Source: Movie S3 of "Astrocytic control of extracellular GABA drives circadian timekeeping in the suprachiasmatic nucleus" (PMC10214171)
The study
The authors keep slices of the mouse suprachiasmatic nucleus (SCN), the brain's main circadian clock, alive in culture and use light-emitting reporters, drugs and genetic tools to ask what the neurotransmitter GABA does in daily timekeeping. Slices are cut at 300 µm from pups 10 to 12 days old.

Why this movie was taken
It is the drug-treated recording; a separate movie shows a vehicle control. One SCN slice is shown in three side-by-side panels. Left: PER2::LUC bioluminescence, reporting the molecular clock. Middle: jRCaMP1a fluorescence, reporting calcium inside neurons. Right: iGABASnFR fluorescence, reporting GABA outside cells. Both fluorescent sensors are delivered by virus and driven by the neuronal synapsin promoter. A baseline interval comes first; then 50 µM (S)-SNAP 5114, an inhibitor of the GABA transporter GAT3, is added, marked by a label at upper left. The movie shows no clock or scale bar in the frames seen, and the frame interval is not stated in the text available.

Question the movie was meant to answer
Does blocking GAT3 change any of the three signals, in level or in daily rhythm, compared with baseline?

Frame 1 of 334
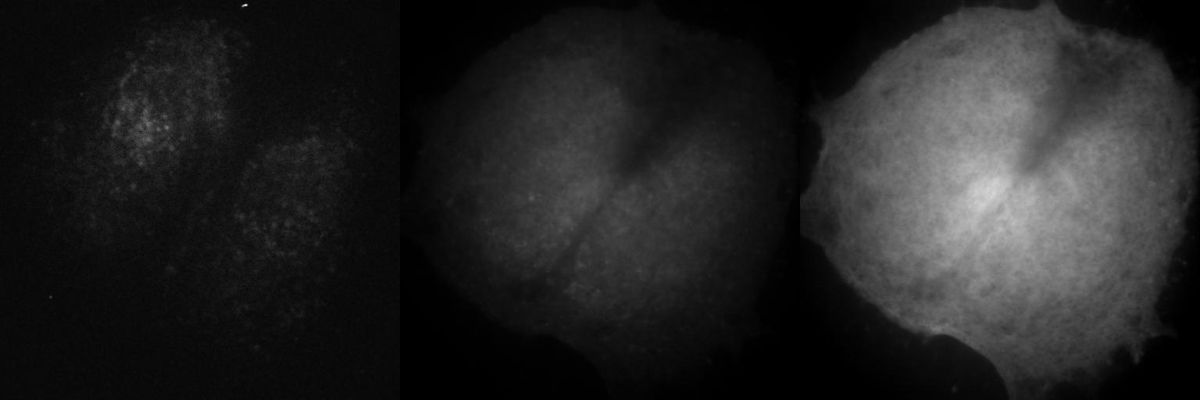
The SCN is a pair of nuclei flanking the third ventricle, which forms the dark wedge and cleft between them here. In each neuron, PER and CRY proteins repress their own genes in a loop of about 24 hours, and coupling keeps the cells in step. From other work, neuronal calcium peaks several hours before PER2. Nearly all SCN neurons make GABA [PMC6588595], while GAT3, the transporter tested here, sits mostly on glia in this part of the brain [PMC7317212]. Blocking GAT3 should therefore test whether uptake sets extracellular GABA, and whether that level feeds back on calcium and the clock.

No drug label is present, so the slice is at baseline. PER2::LUC comes from scattered cells in both nuclei, more strongly from a cluster in one, which could reflect phase, cell number or depth. jRCaMP1a looks dim overall, but both nuclei stand out from the tissue around them, so the neurons are probably not at their quietest. iGABASnFR fills the tissue diffusely and is strongest near the midline, as expected of a sensor displayed across a dense mesh of neuronal processes, although sensor expression and tissue thickness also shape that pattern. Visible nuclei in jRCaMP1a with low PER2 would suit late night or the start of circadian day, but one frame cannot fix phase, and brightness cannot be compared between reporters.

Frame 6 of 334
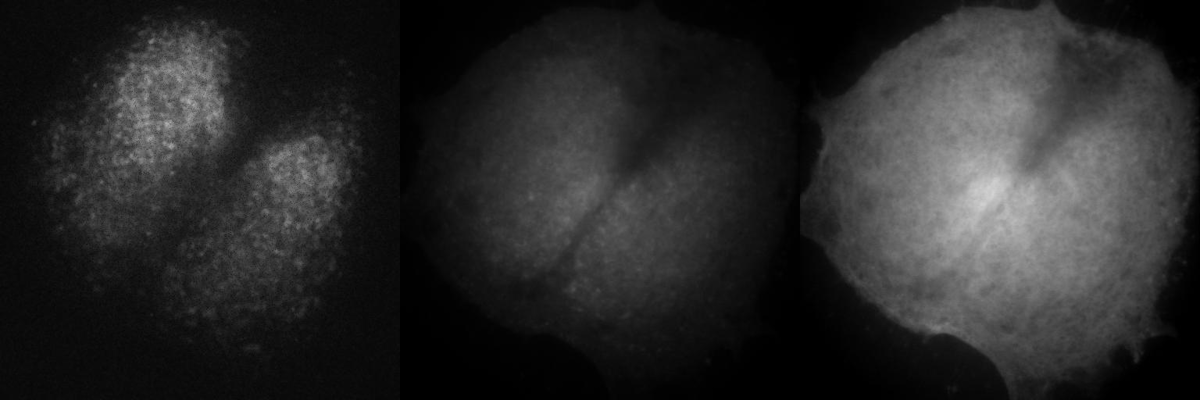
The molecular clock is in its rising phase: neurons across both nuclei are accumulating PER2, and PER2::LUC climbs steadily in every frame. The cells that were already bright in the leading nucleus are joined by neighbours out to its border with the ventricle, and the other nucleus follows, most strongly at its dorsal end. This graded recruitment suggests that cells share one cycle but with staggered phases, in keeping with the dorsal-to-ventral PER2 waves known from other slices. Part of the left-right difference may be timing. Fresh luciferin reaching the tissue could also raise light output, but would not readily explain the order.

Neuronal calcium is climbing too: jRCaMP1a gains roughly 5% in the nuclei, so the neurons are becoming more active as PER2 starts to build. Rising calcium with rising PER2 points to circadian day. Extracellular GABA stays nearly level, as iGABASnFR changes by only about 1%. With no drug added, this is endogenous rhythm, unless the first frames also include settling after recording began.

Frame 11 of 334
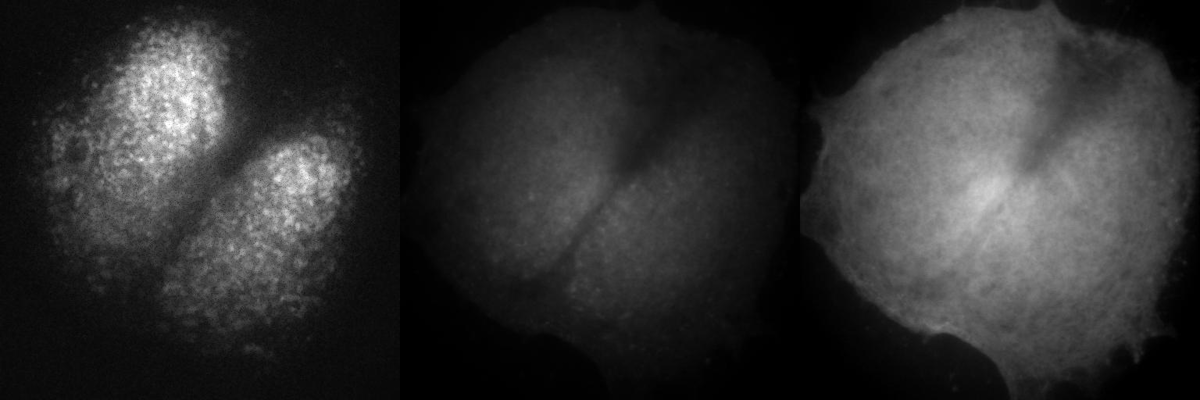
The clock neurons are still accumulating PER2 and have not yet reached their peak. PER2::LUC rises through every frame, strongest in the dorsal part of both nuclei, while the more ventral cells of the less bright nucleus brighten behind it. The two nuclei now look more alike, although one remains brighter. The same cells hold their places and simply glow more, so this is a change in protein level within cells, as clock-driven transcription and translation outpace PER2 degradation.

Neuronal calcium has just passed its peak, at about frame 7, and begins to slip: jRCaMP1a dims by a few per cent and its bright cell bodies stand out less. Calcium turning down beneath rising PER2 fits the known order, with calcium leading by several hours, and suggests the middle of circadian day. Extracellular GABA is at or near a low, with iGABASnFR dimming by about 1%. Bleaching could dim both sensors, and only a later recovery would show a rhythm. No drug is present yet.

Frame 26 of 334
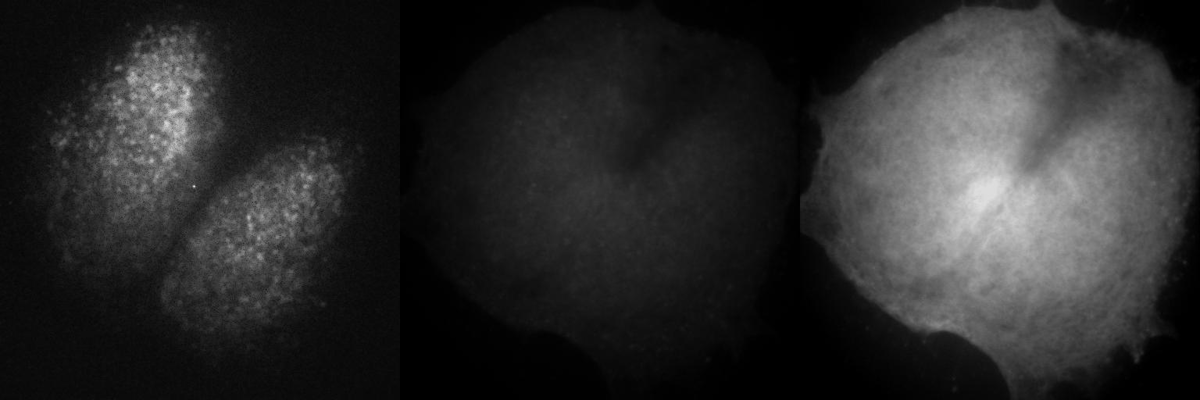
The clock has passed its PER2 peak and entered the declining phase. PER2::LUC crests around frames 16 to 18, then falls below its frame 11 level by now, presumably because PER/CRY repression has slowed new synthesis while existing PER2 is degraded. Cells along the dorsal ventricular border crest first, around frame 12 to 14, and dim first in both nuclei. Cells deeper inside, including a bright medial group just in from that border, crest around frame 16 to 18 and hold their signal longest. Phases are therefore staggered within each nucleus by roughly a tenth of a cycle. The two nuclei crest almost together, so much of their difference is probably cell number, depth or reporter output.

Neuronal calcium keeps falling, and jRCaMP1a loses most of its distinct cell bodies, consistent with neurons quietening into circadian night. Extracellular GABA has been rising since about frame 11: iGABASnFR brightens, especially within the nuclei near the midline. Bleaching cannot explain that reversal. GABA climbing as calcium falls argues against increased activity-driven release and leaves weaker uptake or non-synaptic release as candidates, though sensor expression could contribute. The slice is still undrugged.

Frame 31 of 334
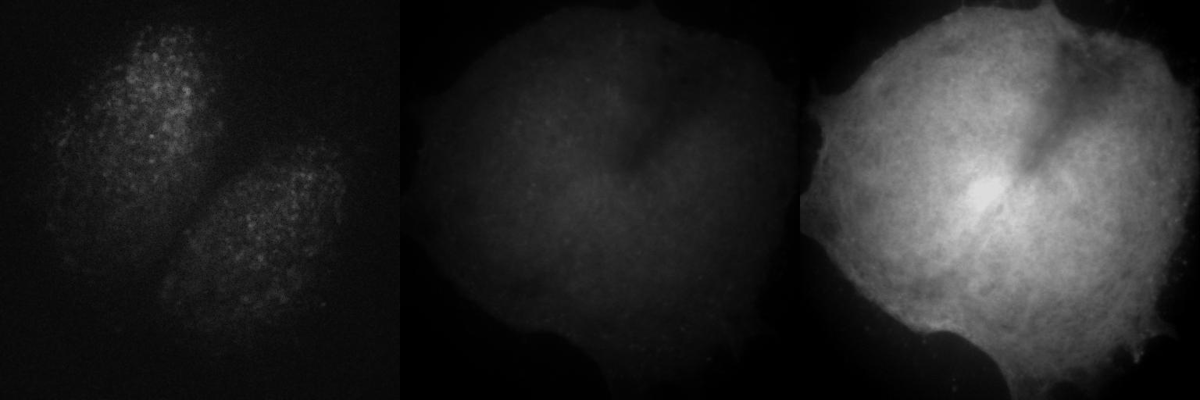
The clock neurons are now losing PER2 quickly: PER2::LUC drops in every frame and is well under half its frame 26 strength, with many cells in both nuclei sinking toward background. Bioluminescence needs no excitation light, so bleaching cannot cause this; degradation probably now outpaces a repressed *Per2* gene. Both nuclei fall together, as expected of coupled cells. The medial group just inside the ventricular border of the brighter nucleus remains most visible, while the border itself is already dark. This group also started brightest, so its persistence adds little evidence of later phase.

Extracellular GABA continues to climb as PER2 falls, with iGABASnFR brightening across the tissue and most near the midline. jRCaMP1a has stopped falling and sits near its floor, so the neurons appear to be in their quiet phase, probably circadian night. High GABA with quiet neurons fits reduced uptake, but non-synaptic release, for instance from astrocytes, would look the same. This is all drug-free baseline.

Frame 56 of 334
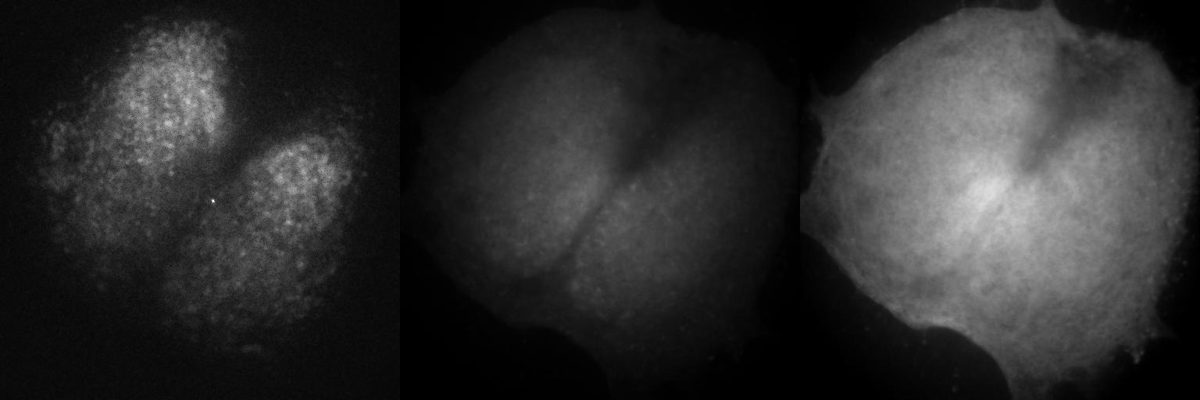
The clock has passed its PER2 trough, around frames 40 to 43, and started a new cycle, presumably as PER/CRY repression lifts and *Per2* transcription resumes. A small cluster of cells inside each nucleus stays visible while its neighbours are dark: its brightest cells have a shallower trough and turn up around frame 38, a few frames early. The main PER2::LUC rise then starts in the dorsal cells and along the ventricular border, which were also the first to dim, and spreads inward and ventrally.

Neuronal calcium turns up well before PER2: jRCaMP1a lifts from about frame 33, while PER2 is still falling, outlines both nuclei by frame 48, and has levelled off near a peak by now. This recovery shows a rhythm rather than bleaching, with calcium leading PER2 by about 10 frames. Extracellular GABA peaks near frame 39, by which time calcium is already recovering, and falls to a low as calcium peaks, so iGABASnFR runs roughly opposite to neuronal activity. Stronger daytime uptake or weaker non-synaptic release could explain this; the drug is still absent.

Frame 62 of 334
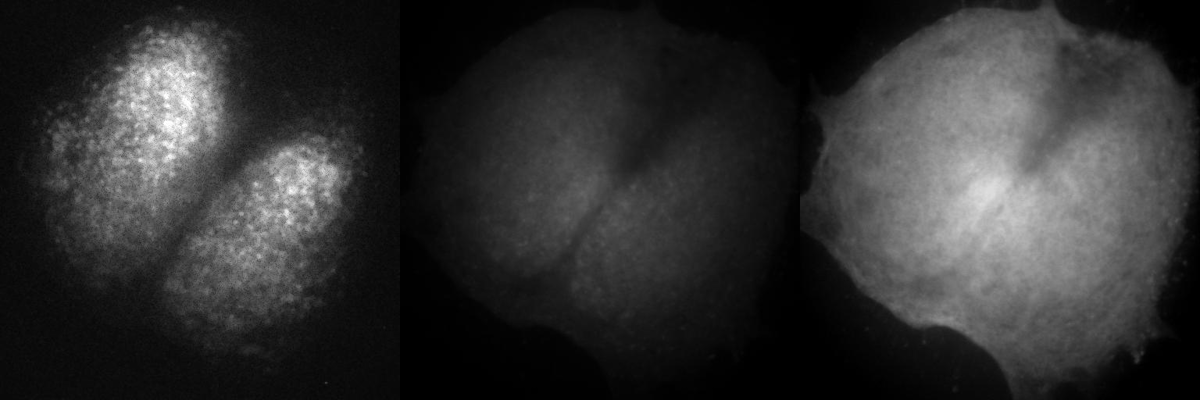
The clock neurons are still accumulating PER2 and are now approaching their second crest. PER2::LUC rises through the interval, first mainly in dorsal cells, then increasingly in the middle and ventral parts of both nuclei. In the brighter nucleus, cells along the ventricular border brighten little more while interior cells overtake them, as expected if the border cells are phase-early. Both nuclei rise together, as expected of coupled populations. The earlier crest near frame 16 and trough near frame 41 are about half a cycle apart, so a roughly 24-hour rhythm would mean about half an hour per frame, with the next crest close.

Neuronal calcium is already falling: jRCaMP1a dims gradually across both nuclei, repeating the first cycle's order of calcium leading PER2. Extracellular GABA has reached its daytime low, around frame 55 and close to the calcium peak, and iGABASnFR now edges upward by about 1%. A further rise into the night should follow if the antiphase pattern is circadian. The slice remains undrugged.

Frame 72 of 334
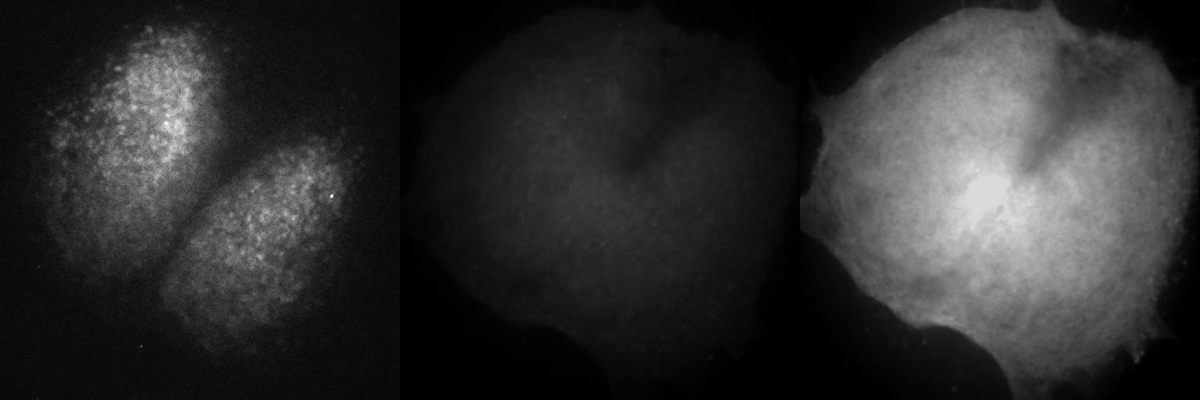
The clock neurons pass their second PER2 crest and start to clear the protein. PER2::LUC peaks around frames 64 to 65, then falls through frame 72, close to the predicted time. Crests about 48 frames apart support roughly half an hour per frame, if the period is near 24 hours. Dorsal cells of the less bright nucleus and the ventricular border of the brighter one have crested first, around frame 60, and dim early again, while the medial group just inside that border stays prominent. The early border is thus repeated from the first cycle.

Neuronal calcium sinks close to its floor as jRCaMP1a loses nearly all contrast between the nuclei and their surroundings. Extracellular GABA, which had only edged up until now, climbs steeply from about frame 62, and iGABASnFR rises across the tissue, most near the midline, where the display begins to saturate. This second rise during falling calcium strengthens the case for an endogenous antiphase rhythm, probably from weaker night-time uptake or non-synaptic release. No drug is present, so GAT3's part remains untested.

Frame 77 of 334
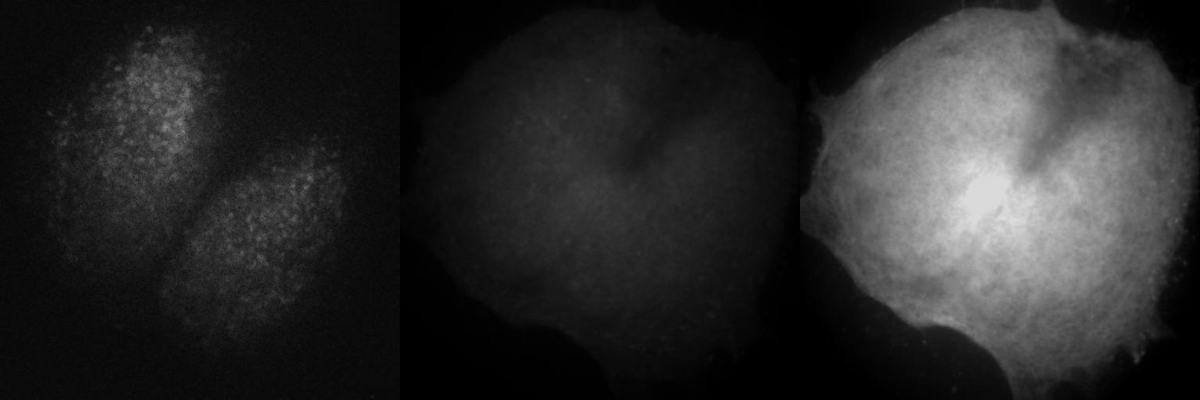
The clock neurons are clearing PER2 at their steepest rate in this cycle, presumably because PER/CRY repression now holds new synthesis low while degradation continues. PER2::LUC falls in every frame to roughly half its frame 72 level. If frames are about half an hour apart, that is a loss of about half in 2 to 3 hours. The matching stretch of the first cycle, 48 frames earlier, fell just as steeply, so the baseline rhythm is repeating well. Both nuclei dim together, and the medial group in the brighter nucleus fades along with its neighbours. Its prominence at frame 72 may therefore reflect higher PER2 or reporter output more than a later phase.

Neuronal calcium stays near its floor, with at most a slight lift in jRCaMP1a, so the neurons remain in their quiet phase. Extracellular GABA stays high: iGABASnFR changes little, although display saturation near the midline could hide a further rise there. The slice is still undrugged.

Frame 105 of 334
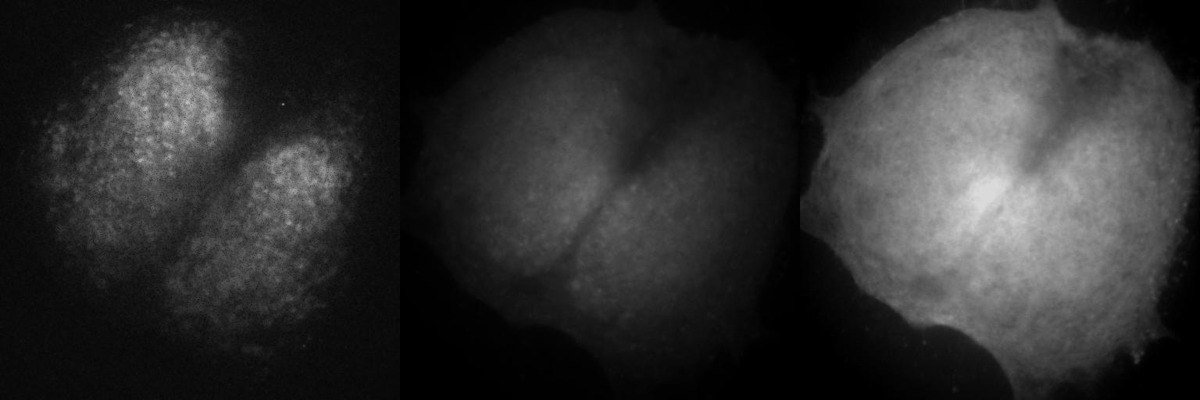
The clock has passed its second PER2 trough and begun a third drug-free cycle. PER2::LUC is lowest around frames 86 to 92, about 48 frames after the earlier trough. The same small cluster inside each nucleus stands out while its neighbours are dark, because its brightest cells keep a higher floor and turn up a few frames early. This is a stable trait of those cells, perhaps of a particular cell type or local network. The main population then restarts dorsally and along the ventricular border, and spreads inward and ventrally, repeating the earlier order.

Neuronal calcium again leads: jRCaMP1a leaves its floor by about frame 82, outlines both nuclei by frame 96, peaks near frame 101 and eases slightly by frame 105 as PER2 climbs. Extracellular GABA peaks near frame 82, then iGABASnFR falls as the neurons become active and reaches its low at about frame 104, close to the calcium peak. More neuronal activity thus again coincides with less ambient GABA, giving a reproducible antiphase baseline against which to judge GAT3 block.

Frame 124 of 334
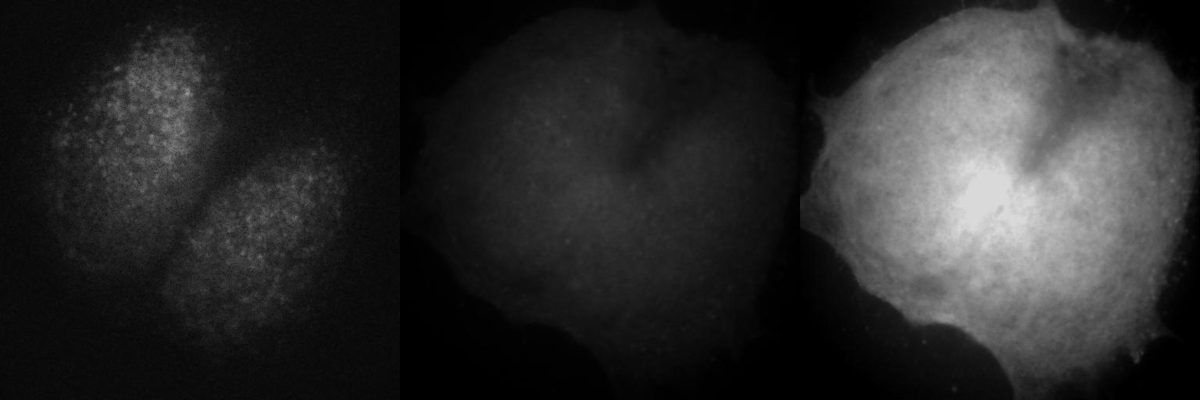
The clock neurons pass a third drug-free PER2 crest and are again clearing the protein. PER2::LUC peaks around frames 111 to 115, close to 48 frames after the last crest, then falls well below its frame 105 level by frame 124. The crest travels through the network: dorsal cells of the less bright nucleus and the ventricular edge of the brighter one crest near frame 108, and cells deeper in both nuclei near frame 113. The medial group just inside the edge stays bright to frame 118, but crests together with the other interior cells. What sets the pattern is therefore an early border, by roughly a tenth of a cycle, more than a late medial group.

Neuronal calcium declines to its floor by about frame 121, as jRCaMP1a loses the outline of both nuclei. Extracellular GABA starts climbing a few frames before the PER2 crest, and iGABASnFR brightens tissue-wide, with the midline now saturating the display. Its rise begins while calcium is still falling, so increased activity-driven neuronal release is an unlikely cause; weaker uptake or non-synaptic release remain candidates. GAT3 is still unblocked.

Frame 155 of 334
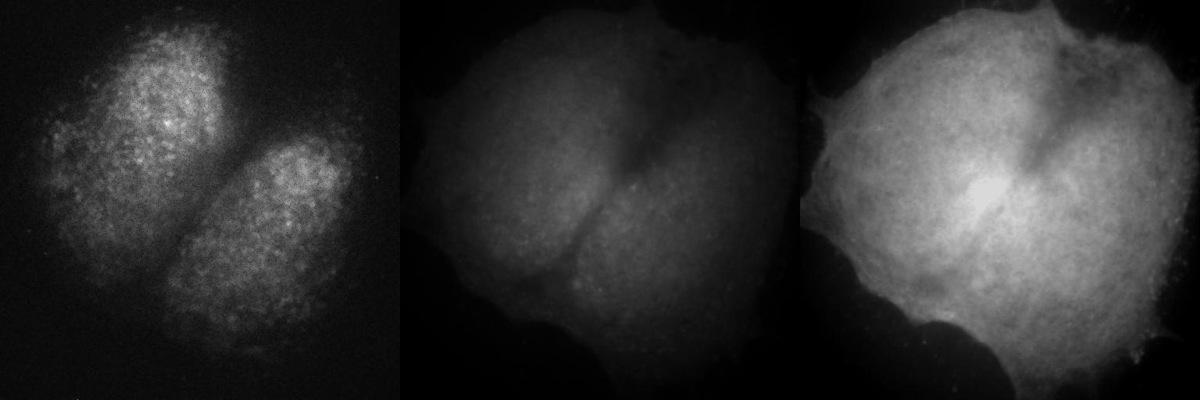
The clock neurons complete their third drug-free trough and start a fourth cycle. PER2::LUC is lowest around frames 134 to 140, again about 48 frames after the previous trough, so the ensemble period is holding steady. The small cluster in the brighter nucleus stands out from frame 134 while its neighbours are still sinking, so its brightest cells probably start their rise slightly early. The main population lights up dorsally and along the ventricular border by frame 145, then rises steeply, with ventral cells lagging at frame 155.

Neuronal calcium turns up before this main PER2 rise: jRCaMP1a leaves its floor around frame 131, outlines both nuclei most clearly around frames 145 to 150, then eases. Extracellular GABA is highest near frame 130, and iGABASnFR falls from about frame 137, once neurons are becoming active, to a low near frame 151 that coincides with the calcium peak. Several repeats of this order make sensor bleaching or drift a poor explanation for the antiphase rhythm. They cannot separate daytime uptake from reduced non-synaptic release, and no drug label has appeared yet.

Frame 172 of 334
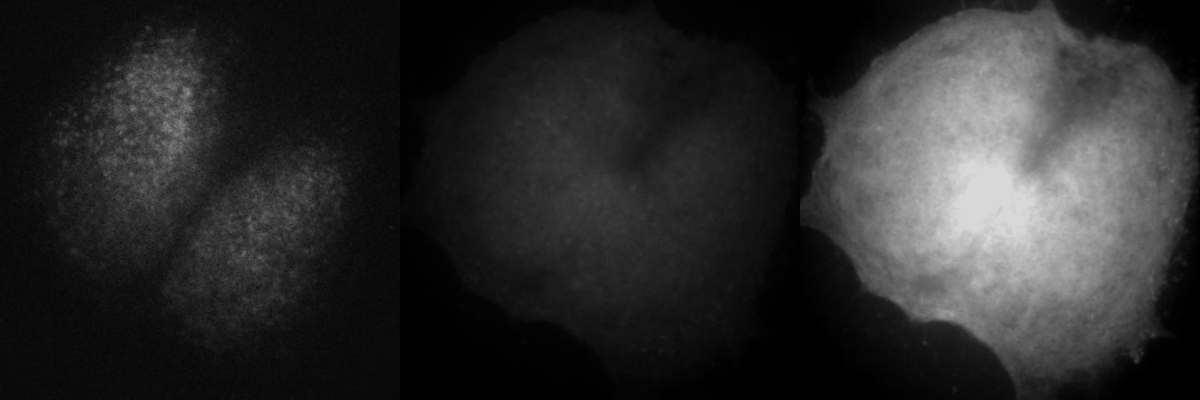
The clock neurons pass their fourth drug-free PER2 crest and begin rapid clearance. PER2::LUC peaks around frames 161 to 163, again about 48 frames after the previous crest, then falls steeply from frame 166 to under half its peak. As before, dorsal cells of the less bright nucleus lead and dim while its deeper cells hold on. In the brighter nucleus the ventricular edge fades before the medial group just inside it, so this phase order is a stable network trait. Each crest has been about a tenth lower than the one before, perhaps as luciferin is used up, so a slow decline belongs to the baseline.

Neuronal calcium is already falling before the crest, and jRCaMP1a reaches its floor by about frame 170. Extracellular GABA turns upward soon after frame 155 and stays high once calcium reaches its floor. The iGABASnFR rhythm is strongest inside the nuclei and weakens steadily in the tissue around them, so it is centred on the SCN; what is seen beyond could be GABA spreading or widefield blur. GAT3 remains unblocked, leaving a well-repeated baseline.

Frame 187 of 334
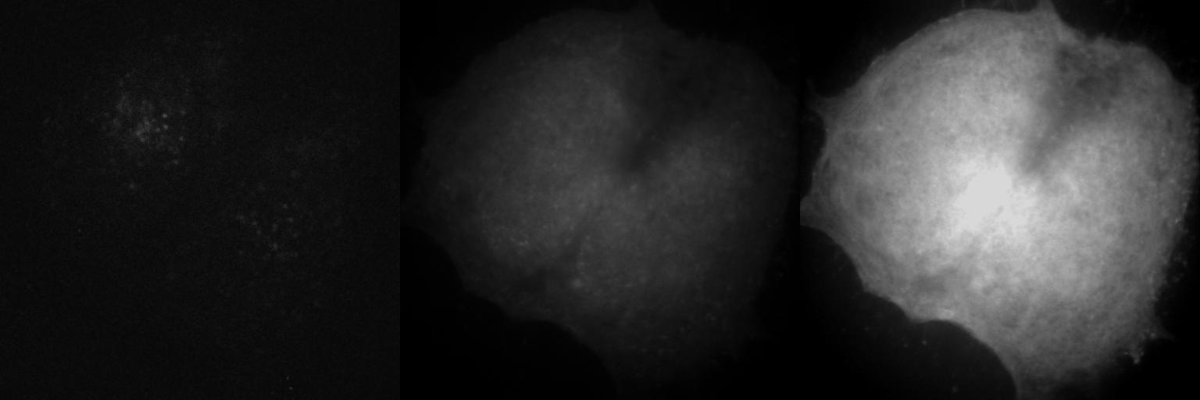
The clock neurons reach their fourth drug-free PER2 trough, with PER2::LUC close to background by frames 185 to 187, about 48 frames after the last. The medial group in the brighter nucleus is among the last to fade, at about frame 179. Just lateral to it, the small cluster stands out from about frame 182, and a weaker cluster emerges in the other nucleus. Going by earlier cycles, the brightest of these cells start to rise a little before their neighbours but crest with them. Coupling thus keeps them in the common cycle while leaving them their own waveform.

Neuronal calcium begins to recover around frame 180. By frame 187 jRCaMP1a outlines both nuclei again, with bright cell bodies ventrally, so the neurons are probably entering circadian day. Extracellular GABA is still high, with iGABASnFR only starting to ease, by about 1%. Neurons therefore turn active before ambient GABA falls much, which makes that fall an unlikely trigger, although display saturation near the midline could hide an early drop. No drug label is present.

